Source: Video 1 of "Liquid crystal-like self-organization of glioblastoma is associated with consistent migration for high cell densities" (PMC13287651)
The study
The authors film human glioblastoma cells, two established lines (LN229, U138) and two primary lines from patient biopsies (GBM4, GBM10), and ask how divisions, density gradients and overall crowding affect migration.

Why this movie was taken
It is an example of the cell exclusion assay. 50,000 cells were seeded inside a confining ring in a 12-well plate and reached confluence in 24 h; the ring was then removed and the layer edge filmed. Cells are most likely GBM4; the video description mentions no drug treatment. Single panel, phase contrast, no fluorescent marker. The assay was imaged every 5 min for 60 h at 37 °C, 5% CO2; the movie has 255 frames, so its real time span and frame interval are not certain. No clock or scale bar is visible in the supplied frames.

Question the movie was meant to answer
What do the layer, its edge and the arrangement of cells within it do over time once the confinement is removed?

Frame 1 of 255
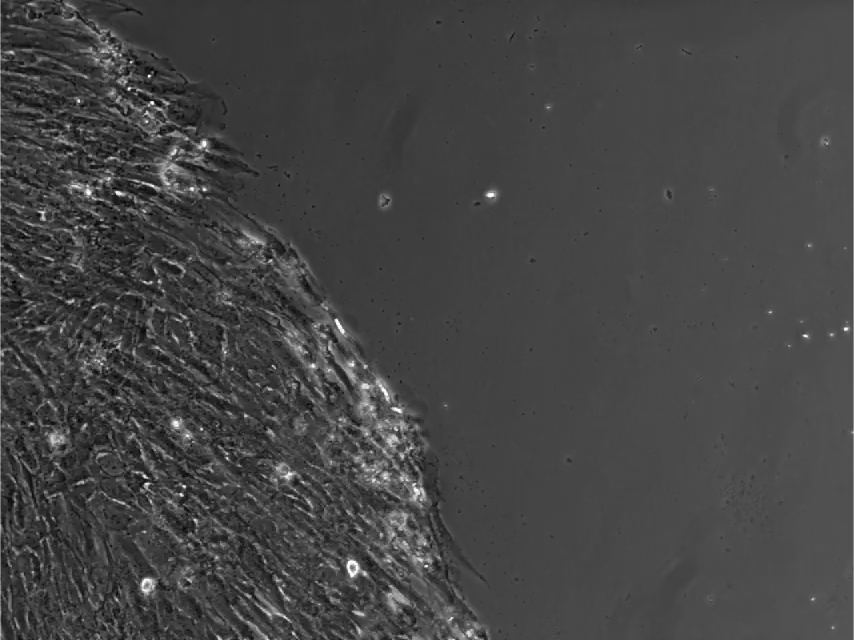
Glioblastoma cells, most likely the patient-derived GBM4 line though U138 is not excluded, form a confluent layer that a ring held in place until shortly before filming. These glia-derived tumour cells are usually elongated and mesenchymal-like. They crawl by actin-driven protrusion at the front, integrin adhesion and actomyosin retraction at the rear, and their contacts are generally weaker and more transient than those of an epithelium. When crowded, spindle cells tend to align with their neighbours, so packing sets both their orientation and the directions open to them. Removing the ring gives the edge cells free substrate, and the assay asks whether they leave as a sheet, as streams or singly, and how falling density reshapes the layer behind them.

At this point the layer is still packed and its boundary keeps the ring's smooth arc along most of its length. Only a few edge cells have begun to spread past it, one as a thin fan-shaped lamella in the upper part and one as a long tapered process lower down. The interior cells already lie in bundles, nearly perpendicular to the upper edge and oblique to the lower one, with a zone of mixed orientation between them. Along the middle of the edge many cells run parallel to it, probably guided by the former wall, whereas higher up several tapered tips already point outward. The phase-bright rim suggests thick, piled-up or rounded cells, perhaps with ring-damaged ones. The few round, bright cells inside could be dividing, dying or loosely attached; one frame cannot tell which.

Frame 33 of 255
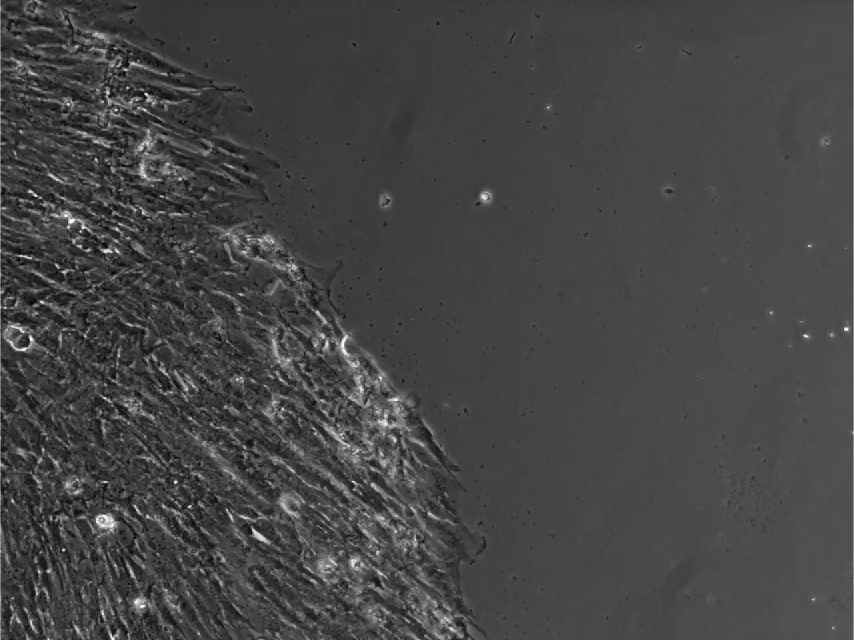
The edge cells have begun to invade the free substrate, but the layer behind them is not yet following. Where cells already pointed outward, in the upper part, tapered tips reach farther as joined, parallel streams, while the bright clump riding just behind them slides back by several cell widths. These cells are therefore stretching forward more than carrying the tissue with them. Along the middle, where cells lay parallel to the old wall, the boundary has barely moved. These cells probably have to turn and respread first; a thin fan-shaped lamella is now opening there, and others farther down, suggesting actin-driven protrusion onto bare substrate.

The interior is anything but still. Just behind the lower edge, most of the oblique spindle cells move away from the edge, on average by about one cell width, while deeper bundles move along their own axis toward it. Such opposed lanes fit spindle cells that crawl along a shared axis in either direction; recoil of the crowded rim after ring removal could add to the inward movement. The packing stays tight, so any drop in density has not yet reached them. Several interior cells round up and disappear from view within a few frames, consistent with mitosis, though death or detachment remains possible. One bright cell persists much longer, making ordinary division less likely for it.

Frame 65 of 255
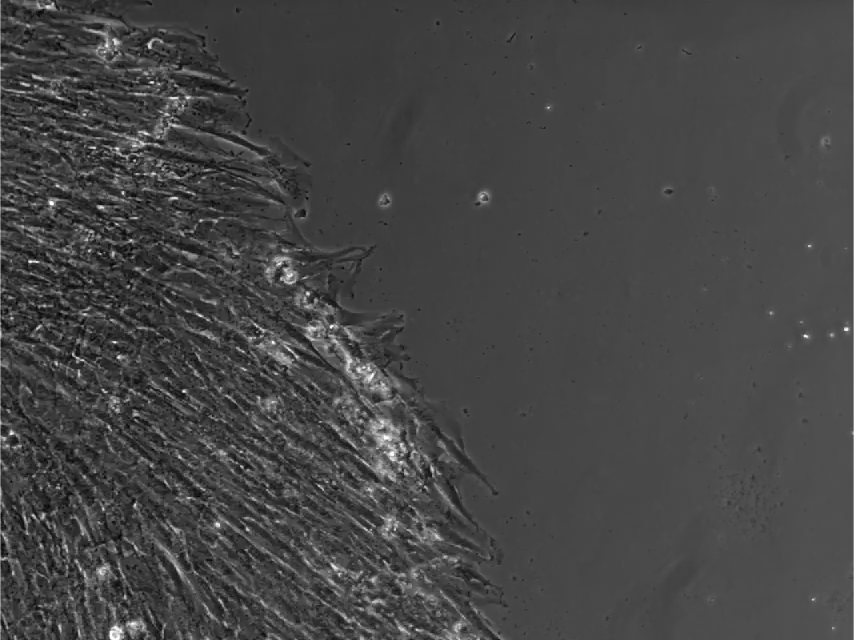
The middle of the edge, which had lagged, is now invading. Several cells there have pushed past the old rim and turned broad lamellae and pointed processes onto bare substrate while keeping contact behind, so protrusion is probably reorienting cells that once lay along the wall. The upper streams gain less ground, and the lower cells leave obliquely as tapered spindles, each front following its local cell axis.

The bright rim has gathered into clumps that now sit behind the new leading cells, probably rounded cells or debris lying on the layer.

Farther back, the zone of mixed orientation between the upper and oblique bundles has largely aligned with its neighbours, so the streams now turn smoothly from one direction to the next. The band behind the lower edge, which had been moving inward, now moves mostly toward the edge, as do the deepest bundles; about a fifth of it still moves the other way. Neighbour alignment, perhaps with stretching as the front pulls outward, could explain both changes; the layer still shows no gaps. One interior cell rounds, pinches into a doublet, then loses its bright outline, which strongly suggests cytokinesis and respreading, so division continues within the crowded layer.

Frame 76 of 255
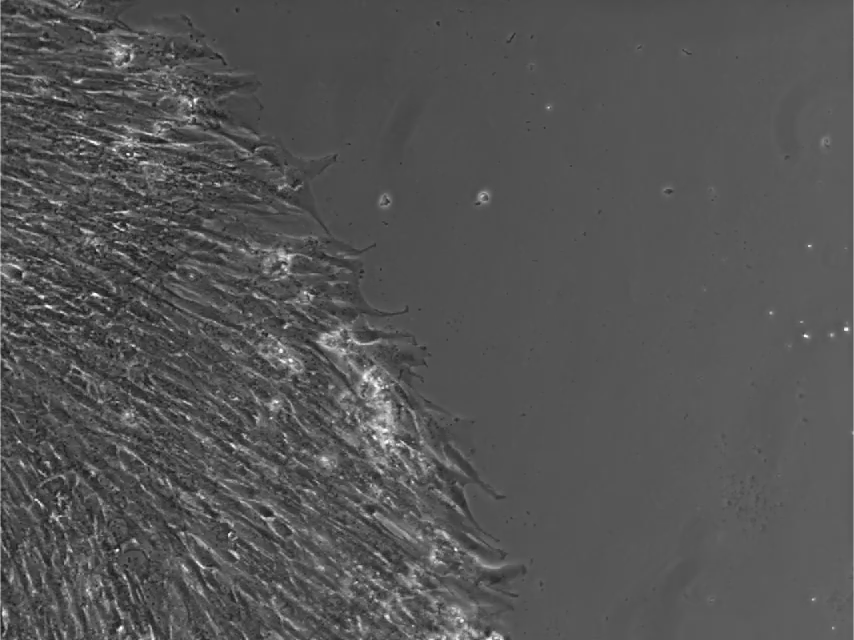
The upper edge cells, which had been gaining less ground, now spread onto bare substrate again. At the notch where the upper streams meet the middle, a cell has opened a broad lamella drawn out into pointed corners, while the tissue just behind looks flatter and less tightly striped, the first hint that crowding is easing near the front. In the middle, the leading tips hardly advance, but the sheet between them fills forward into smooth concave edges. That shape would fit cortical contraction pulling between firmly adhered tips, so these cells are probably consolidating adhesions and drawing their bodies up. No cell has broken away.

Division continues among the aligned spindles. Just behind the lower edge, one cell rounds up, becomes a doublet and loses its bright outline within a few frames, most likely cytokinesis and respreading. Deeper cells round up equally briefly, though no doublet is clear. The streams close around these sites without visible gaps, so local rounding does not disrupt their alignment.

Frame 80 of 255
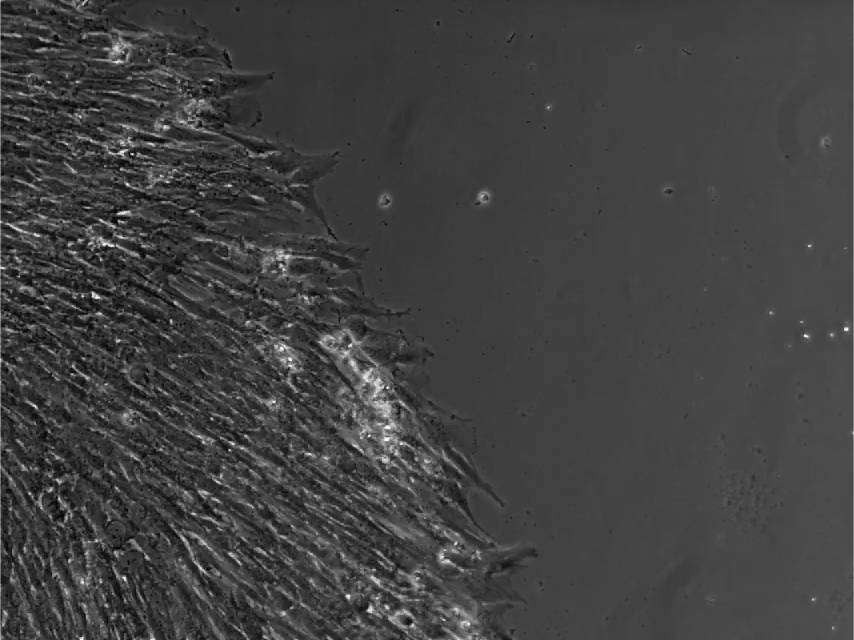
The edge cells keep exploring the bare substrate through cycles of protrusion and withdrawal, while the front as a whole gains little ground. At the upper edge, one cell pushes a broad lamella out into a sharp point. At the lower corner, another extends its lamella and turns its tip slightly upward. Between them, one tapered tip just below the notch draws back slightly and the neighbouring tips barely move. Such uneven behaviour is expected if each leading cell balances actin-driven extension against adhesion and contraction. The notch cell keeps its two pointed corners and the concave margin between them, which supports the idea of a contractile cortex strung between firm adhesions.

Inside the layer, a far-interior cell rounds up and then blends back into its stream, while a mid-layer spindle rounds only briefly; both fit mitosis, though no clear doublet forms. Near the lower edge, another cell has just rounded up. The streams keep their direction around them, without visible gaps. The layer's overall darkening follows illumination, so it does not indicate thickening.

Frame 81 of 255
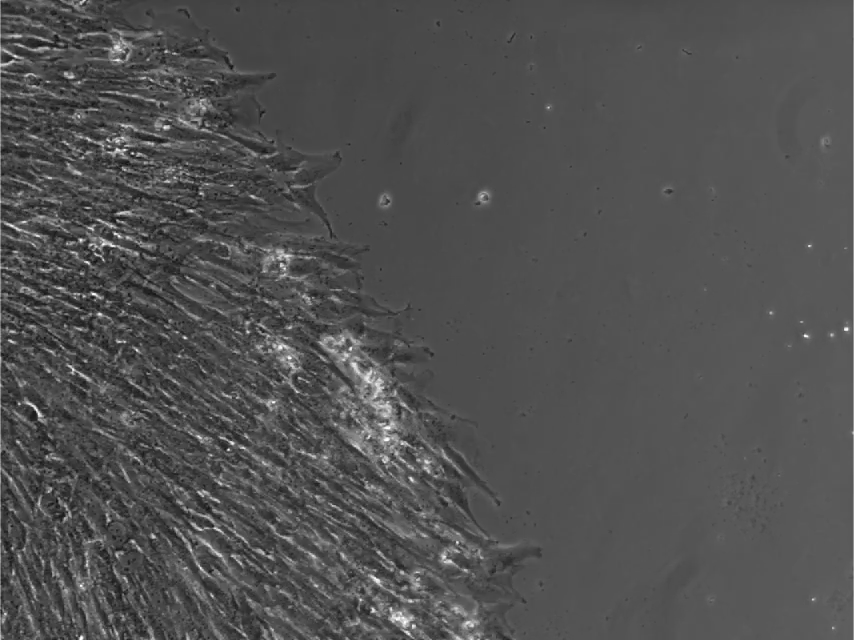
The edge cells hold their foothold while adjusting individual protrusions, so the front neither gains nor loses meaningful ground in this single step. At the upper edge, a small lamella that had a broad, rounded margin now ends in a compact dark tip, as if its thin sheet had partly withdrawn or folded around a remaining adhesion. The notch cell keeps its two corners and concave margin, and the lower corner cell retains its extended tip, so these anchored shapes outlast the faster remodelling of thin lamellae.

Inside the layer, a cell at the far-interior side now shows a curved bright halo around a dark body, which suggests local rounding; mitosis is possible, but death or detachment is not excluded. The rounded cell near the lower edge has lost its clear outline among bright neighbours, without a convincing doublet. The streams keep their direction, and their sharper streaks probably reflect a focus or illumination shift rather than changed packing.

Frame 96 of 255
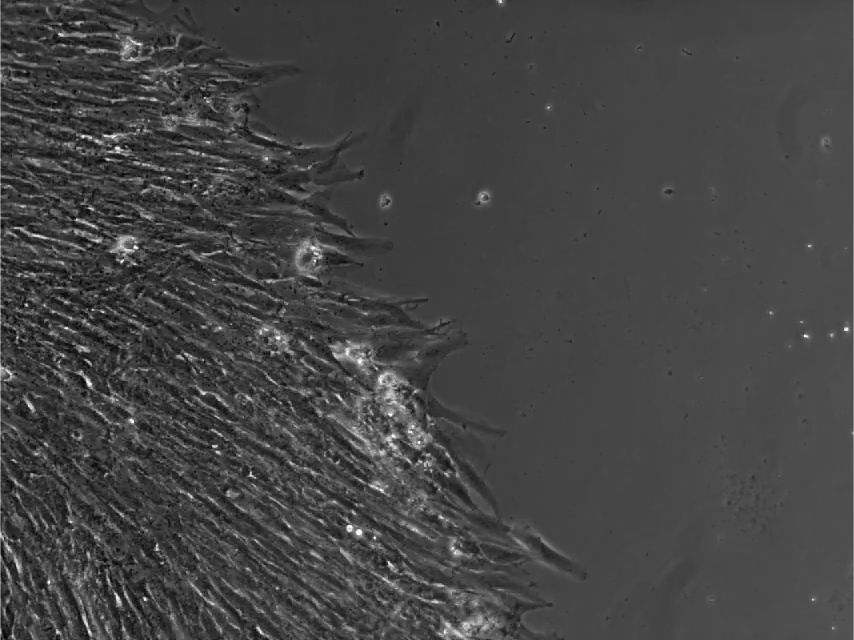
Cells behind the edge now move outward along with the leading tips, though not as one body. The bright clumps riding on the layer work as passive tracers: the one behind the upper-middle front and the large one on the old rim both shift outward, while debris on the bare substrate stays put. Behind the lower edge about half the tissue moves toward the front and a third still moves inward, so opposed lanes persist within the advancing layer. The large clump also loosens and shrinks, as if the cells beneath it were spreading.

At the front, the notch cell region resolves into several narrow processes. In the middle, a broad lamella advances with a concave margin, and a slender process reaches out just below it. The lower corner cell turns its upturned lamella into a long outward spindle, probably as its protrusion polarizes, and keeps its rear contact.

Division continues: two deep spindles round, become close pairs and blend back into their streams. By contrast, two compact refractile bodies persist near the lower edge and drift outward with the cells; dying fragments are likelier than respreading daughters.

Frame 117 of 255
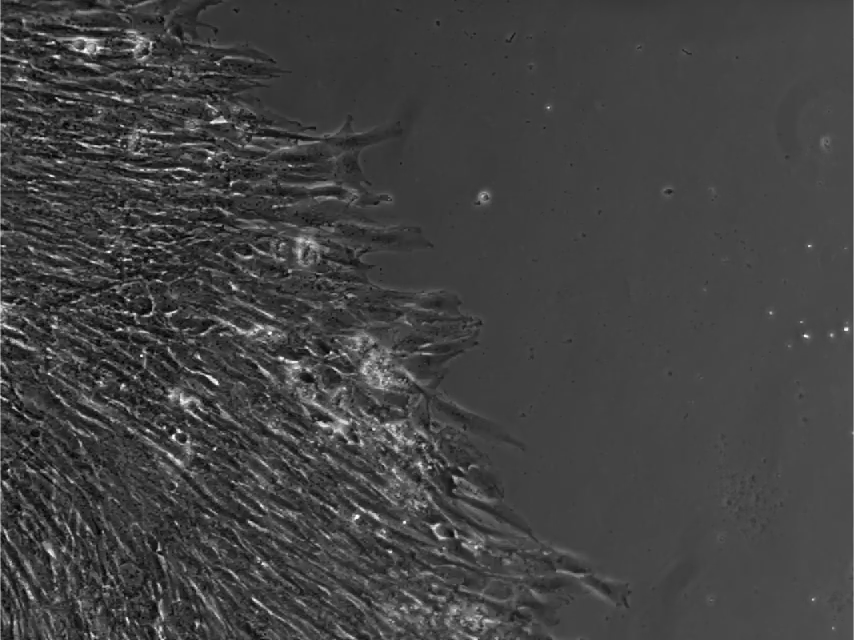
The edge cells now push out as several multicellular fingers, keeping their rear contacts. In the upper-middle group, one leader extends a long process while a neighbour reaches a particle on the bare substrate; the particle is no longer separate, so the cell has probably covered or picked it up. At the middle, the broad lamella resolves into blunt, parallel processes, and the lower corner spindle continues outward. One tip near the upper edge draws back slightly while another cell opens branched lamellae above it, so gains remain local. Concave bays between the fingers fit tension between anchored leaders.

Behind the front, neighbouring streams run in opposite directions. Deeper oblique cells move almost entirely toward the edge, while just over half of the band behind the lower edge moves back into the layer along a similar axis. Alignment thus fixes the axis of movement but not its sense, as expected of nematic rather than polar order. The clump behind the upper-middle front barely moves. Three interior cells round and quickly blend back, consistent with mitosis. Small dark, bright-edged bodies now interrupt the streams; dividing cells or small openings are both possible. Where the upper and oblique streams converge, a few cells cross at conflicting angles. The two refractile bodies become one and then fade with little net drift, favouring debris over daughters.

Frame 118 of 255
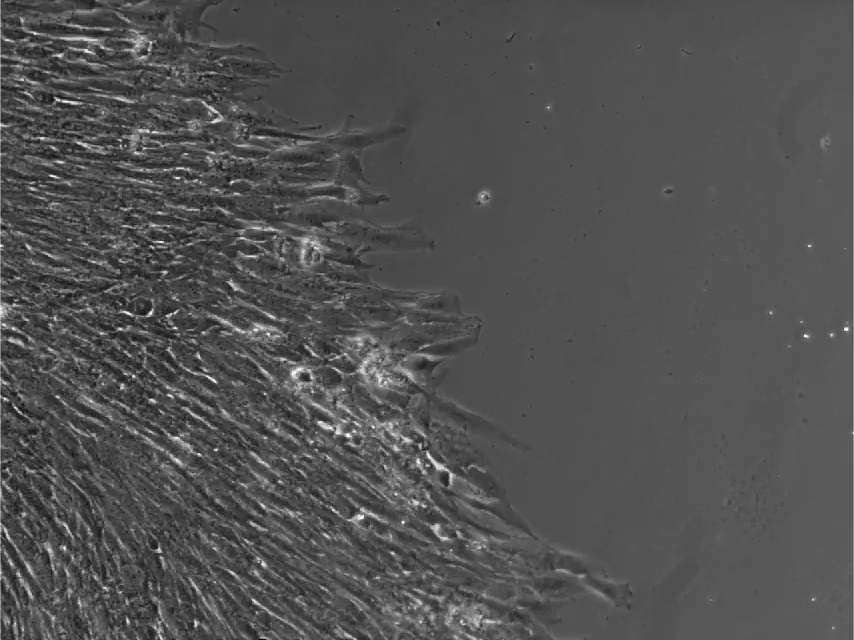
Division and cell reshaping now change the layer more than advance does; the front gains almost no ground in this step. In the middle, beside the large clump, a leading cell that was broad and flat now has a thick, dark body tapering into its outward process. It has probably drawn its body up by actomyosin contraction, though early mitotic rounding would look similar.

Inside the oblique streams, a close pair of small, bright-edged bodies loses its outline, as expected if daughters respread after cytokinesis. Just behind the edge, a bright patch gives way to two adjacent dark bodies, possibly a new division. Other cells round up, including one in the zone where the streams meet, and beside the clump a dark body gains a sharp, bright halo. Such quick turnover favours rounding cells over the small openings I also considered. The streams close around these sites and keep their direction.

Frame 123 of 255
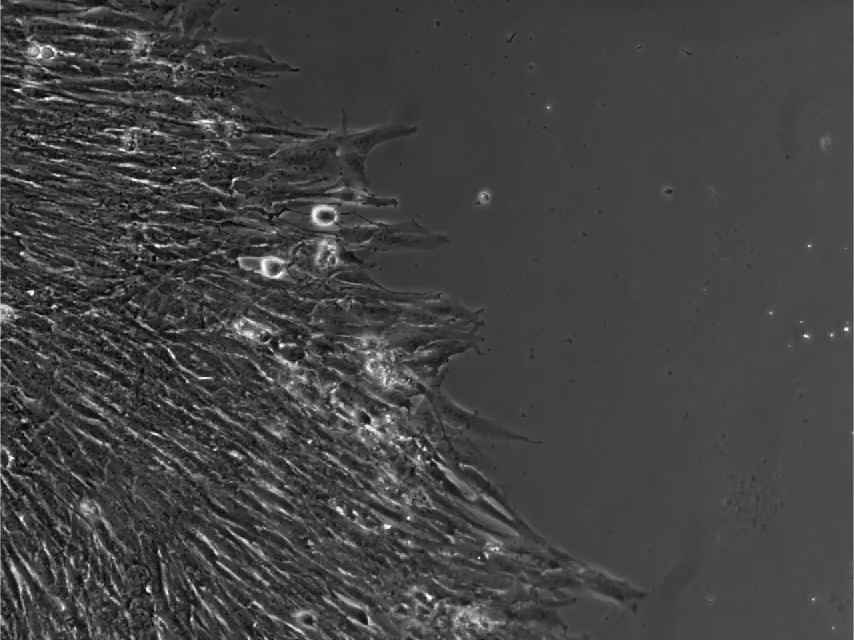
Several cells round up for division close to the front, while the leaders keep advancing. Behind the upper-middle fingers, a flattened spindle gathers into a phase-bright ball within about two frames. Beside the nearby clump, one cell rounds and breaks into a small bright cluster that soon blends in. Its neighbour then draws its body into a ball but keeps a tapered tail, as mitotic cells often do when they hold retraction fibres or remnants of their old shape. Far inside the upper streams, another cell rounds and pinches into a clear doublet, most likely cytokinesis.

The thick-bodied leader in the middle gains a sharp halo, then flattens again within a few frames; this favours mitotic rounding over the simple contraction I proposed, although I see no doublet. The rounded cell where the streams meet also blends back quickly.

Most leading tips make small outward gains past stationary debris, and the lower corner spindle gains most. Stream direction is unchanged, so these divisions have not visibly disturbed alignment.

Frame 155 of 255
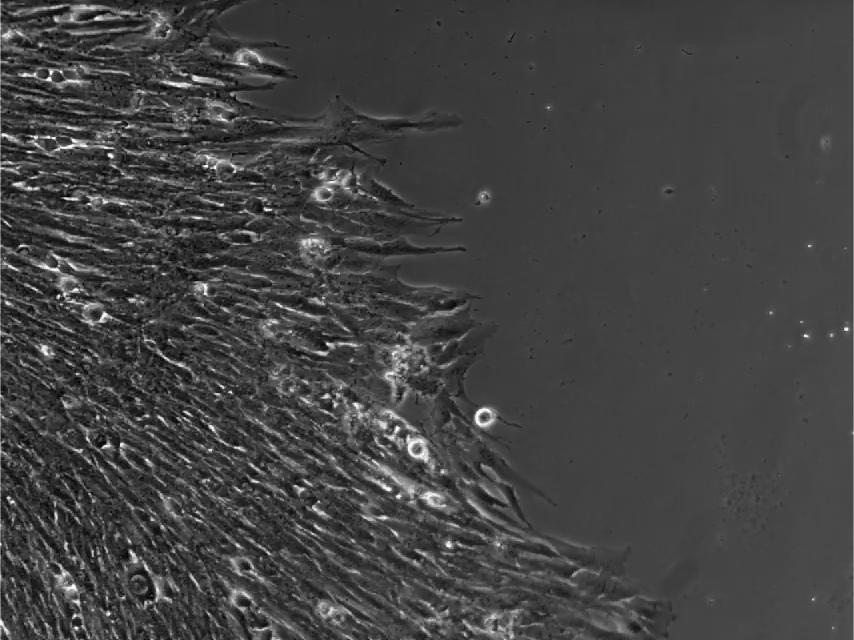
Cells at and just behind the front now complete clear divisions, and even leaders enter mitosis, which pauses individuals without stopping their groups. Both cells that had rounded behind the upper-middle fingers pinch into doublets, the outer one after about six frames, and its daughters respread within two frames into tapered bodies close to the edge, so a division can return cells to the front. In the middle, an edge cell rounds, pinches into a doublet and flattens again, all within about five frames. Its upper neighbour, an outward-pointing leader, has since become a bright ball holding a thin fibre where its long process had been, as expected if mitosis dismantles adhesions and leaves retraction fibres. Two more cells round side by side in the upper-middle group.

Three upper-middle leaders extend narrow processes and the lower corner group advances behind broader lamellae, but the uppermost tip hardly gains. The large rim clump moves outward, while the one behind the upper-middle fingers slips slightly backward. Flow inside the upper streams and behind the lower edge is close to balanced between outward and inward lanes, so the tips extend without a clear forward flow of all the tissue behind.

The convergence zone is no better aligned than before. A large, ringed dark body deep in the lower layer persists, so ordinary mitosis is unlikely; a vacuolated cell or a cavity is possible.

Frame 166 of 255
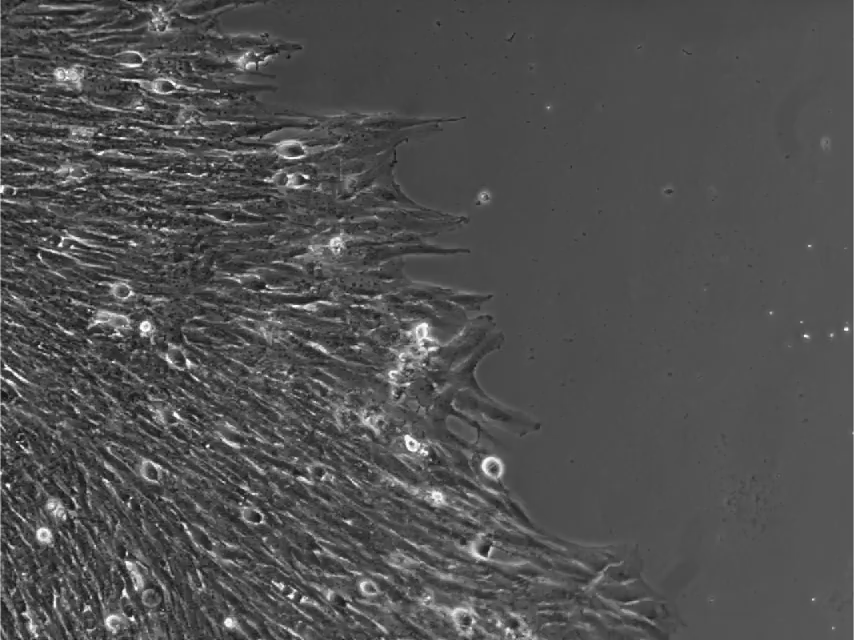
The leader that rounded up at the middle of the edge has divided and finished its pause: the ball pinches into a doublet, both halves respread within a few frames, and the outer one's broad process now reaches farther than before, so mitosis has not cost this site its lead. Its lower neighbour now takes a turn, passing through a tailed, pear-shaped stage and becoming a ball as its outward spindle withdraws. In the upper-middle group, the two cells that had rounded side by side each break into lobes, as in cytokinesis, and flatten into a sheet with a smooth, concave margin, while a cell along the fingers rounds and respreads as the tip holds.

Advance is mostly local here, although the clump behind these fingers now shifts outward. A small oval opening appears among the middle leaders' processes, possibly a gap left as cells stretch apart.

Not every rounded cell survives. One beside the large clump stays round for about ten frames, twice as long as the dividing cells, then erupts into blebs and shrinks to a small refractile body without respreading, which fits apoptosis, perhaps after a stalled mitosis. A second bright rounded cell farther toward the lower edge also breaks up and shrinks. Where streams meet, another breaks into a bright cluster and condenses to a small ball, favouring death. The deep ringed body persists and drifts along its stream.

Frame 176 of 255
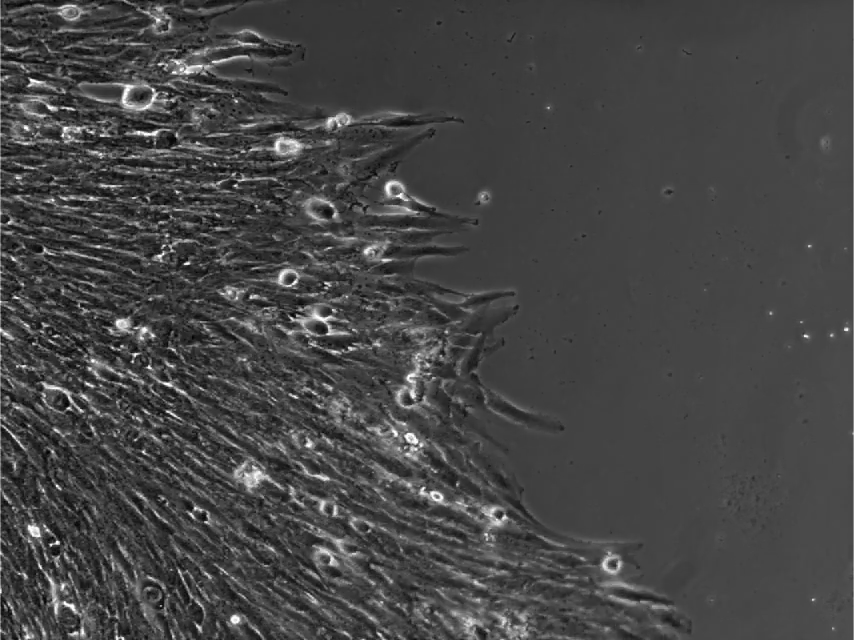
Division now reshapes the front itself, and rounded cells are at their most frequent so far. In the upper-middle group, the flat sheet that bridged two fingers with a concave margin gathers into a ball within a few frames and then breaks briefly into small bright lobes; almost at once a body with an outward tail rounds in the same place. The bridge is lost and the bay deepens. Mitotic loss of adhesion probably did this; the lobes suggest one division followed by a neighbour entering mitosis, though a single cell is not excluded. On the uppermost of these fingers, a cell rounds for three frames and pinches into a clear doublet while its tip stays out. The rounded leader below the middle group breaks into lobes and flattens back into a smooth edge, as expected after cytokinesis, and a lower corner cell has just rounded up.

Around these pauses, the middle leaders and lower corner still advance. Tissue flow is uneven: the clump behind the upper-middle fingers moves outward while the tips just ahead mostly hold, so bodies are catching up, but the small bright bodies behind the middle edge, the remains of dying cells, stay put.

The oval opening there is no longer visible, so it was transient. Deep in the upper streams, a rounded cell adjoins a smooth, tapered space, possibly its vacated footprint. Another upper cell stays round unusually long, suggesting delayed mitosis.

